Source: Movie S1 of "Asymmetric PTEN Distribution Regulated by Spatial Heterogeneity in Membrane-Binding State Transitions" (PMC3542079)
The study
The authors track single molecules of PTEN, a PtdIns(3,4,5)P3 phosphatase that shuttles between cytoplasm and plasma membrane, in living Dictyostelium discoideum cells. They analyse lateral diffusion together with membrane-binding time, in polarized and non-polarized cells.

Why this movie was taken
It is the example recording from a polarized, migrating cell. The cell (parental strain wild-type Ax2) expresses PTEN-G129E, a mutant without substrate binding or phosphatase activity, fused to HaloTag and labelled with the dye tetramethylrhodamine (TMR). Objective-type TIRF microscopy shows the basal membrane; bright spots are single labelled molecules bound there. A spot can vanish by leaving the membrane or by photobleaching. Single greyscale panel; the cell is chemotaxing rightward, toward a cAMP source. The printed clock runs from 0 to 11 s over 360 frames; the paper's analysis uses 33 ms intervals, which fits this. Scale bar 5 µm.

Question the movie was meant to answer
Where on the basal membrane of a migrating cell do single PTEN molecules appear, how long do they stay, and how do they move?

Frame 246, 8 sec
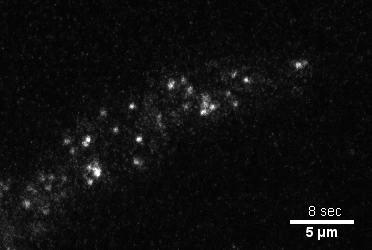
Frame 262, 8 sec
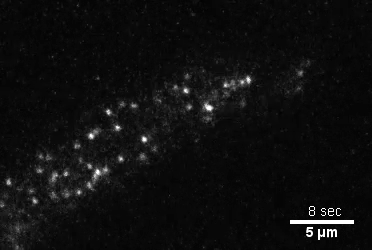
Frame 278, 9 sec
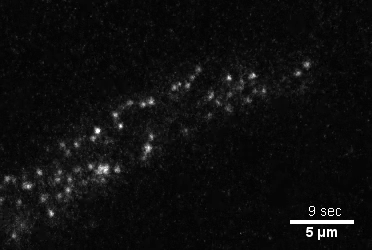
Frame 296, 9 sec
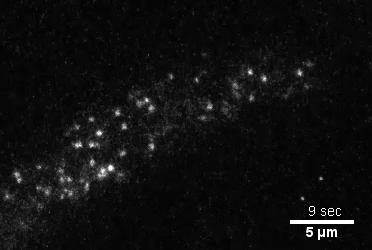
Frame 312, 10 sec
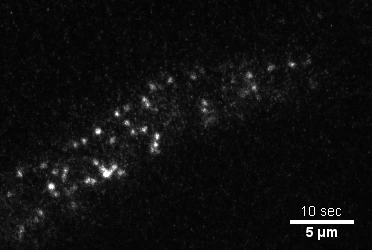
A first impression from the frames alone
PTEN repeatedly condenses and spreads at one rear-flank site that travels with the crawling cell. Seen: at about 8 s the brightest PTEN signal in the footprint forms here. It passes through compact cluster (246-257), chain (262-267), cluster (277-288), bar and V (298-312), very bright spot (318), arc (324-329), row (335-349) and two spots (356), and stays among the brightest signals for over 3 s. The site advances about 1 µm, mostly before frame 335, then nearly stalls as the cell slows. Single molecules diffusing independently should scatter within this time. Inference: the cell carries something that favours binding or slows PTEN, such as a PtdIns(4,5)P2-rich patch, a protein partner or a membrane fold. Because G129E has no substrate binding, catalysis by the labelled molecules cannot create the patch, although wild-type PTEN in this Ax2 cell could contribute.

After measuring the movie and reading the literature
A moving hotspot gathers PTEN near cell's rear
In the one crawling amoeba filmed, one micron-wide spot near the rear flank gives about three times the PTEN signal of comparable places for almost four seconds and moves forward with the cell, more than independent random motion gave in simulations; why is untested.

The test that would settle the cause, a membrane marker with a lipid sensor, cannot be run on these movies. What follows is one event in one crawling cell.

Single PTEN molecules land on the basal membrane, wander and leave. Near the lower rear flank a cluster builds from about frame 230 and is the brightest place under the cell in all 11 sampled averages from 250 to 350. Its shape changes between frames. It advances 1.1 µm along the body axis while the front advances 0.9 µm, and both stall together.

Could independent molecules do this? I simulated them with the paper's pooled tail kinetics, the observed footprint and the diffuse light. The best four-second path averages 4.1-4.6 molecule equivalents, or 5.1 with kinetics slowed to 0.4; the highest single run reached 7.2. The site has 8.1, above 174 of 174 simulations. The rest of the movie gives 4.7-4.9, at or slightly above the null. An earlier null suggested chance, but was flawed.

What gathers them is not settled. New tracks, occupancy and signal each rise about threefold, while step size and pixel memory resemble other places. Models that hold molecules predict longer memory than seen; models that add arrivals predict too many arrivals for the light. Late in the event, births are not unusual although the signal is highest. So the reader's "favours binding or slows PTEN" cannot be split, and a PtdIns(4,5)P2 patch or partner protein is inference.

Extra membrane or closer contact is nearly as likely: it gives more landings with normal behaviour, spots nearby are a fifth brighter, and topography is known to imitate clusters. Against it, a threefold excess is large, and cells under agar, as here, showed no folds in electron microscopy.

Movie S2, a non-polarized cell, shows a weaker four-second excess (6.0 against 4.1-4.4), although its short-term maximum is within the null. So nothing ties such sites to the rear in general.

The paper pools tail against pseudopod and mentions no local site in the text, table and figures I opened; Fig 8 and S6 stayed unopened. The nearest opened study proposes PTEN/PtdIns(4,5)P2 clustering from in vitro work; another assumed uniform landing. Searches found no micron-sized, travelling PTEN hotspot. The event is real and unexplained, and needs two-colour imaging in more cells.

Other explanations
1) More membrane or closer contact (fold, ridge, footprint topography): about 40%, untested without a membrane marker. For: more arrivals and signal together with unchanged kinetics is what it predicts; the haze between spots is higher (31 versus 20 in the brightest simulation, which has less signal); isolated spots near the site are 21% brighter (2296 versus 1900; neighbours' light could add); topography is known to imitate clusters (PMC11217499). Against: a 3x excess from membrane alone needs about three layers; agar-overlaid migrating Dictyostelium, as used here, showed no folds by SEM or TEM (PMC5636814; other cells); the nearby outline shows no clear retraction. 2) Internal vesicle, endocytic structure, or partly static aggregate: about 10%. Against: shape changes between frames and steps are not small; a stable core is not excluded. 3) Chance: about 3%; 0 of 174 simulations, but kinetics are pooled averages, one slow run reached 7.15, and the event was chosen because it looked bright (though the statistic scans all places and times). 4) Display, drift or splice artefact: about 2%. Lateral gathering as the seed: two tracks entered and none left in 216-250, none entered and two left in 251-300, two entered and none left in 301-357; too few to decide.

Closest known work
Nearest, PMC7048775 (opened, passages): PtdIns(4,5)P2 lengthens PTEN binding and lowers its mobility in vitro; proposes PTEN/PtdIns(4,5)P2 clustering. Same idea; it shows no micron-sized cell hotspot in the passages read. Left as new: one persistent site moving with a crawling cell, in a catalytically dead mutant (wild-type PTEN is present in Ax2). PMC4161299 (opened, passages): single PTEN molecules in Dictyostelium; assumes spatially homogeneous association, supported by homogeneous trajectories; this site may be a local exception. PMC6203803 (opened, passages): PIP3 suppresses PTEN's stable binding site; whole-cell domains. PMC10689845 (opened, passages): back-state sorting of PTEN and lipidated proteins, larger scale. PMC11217499 (opened, passages): topography makes false clusters. PMC5636814 (opened, passages): no folds under agar. PMC8855053 (abstract opening only): back-state phosphoinositide gradients.

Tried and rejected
A first null, normalised to the footprint mean, gave 4.3±0.7 against a real 4.41, seemingly explaining the site as chance. Rejected because molecules could stick outside the shrinking outline and diffuse light, a large part of the real mean, was missing; the corrected null in molecule units roughly reproduces the rest of the movie. Retention-only models fail on pixel memory, association-only models on signal per arrival, so I dropped my first claim that slowing is disfavoured. The edge-distance comparison gave the same excess but its mask exceeds the visible edge, so its distances are not used. Entry/exit counts are too few.

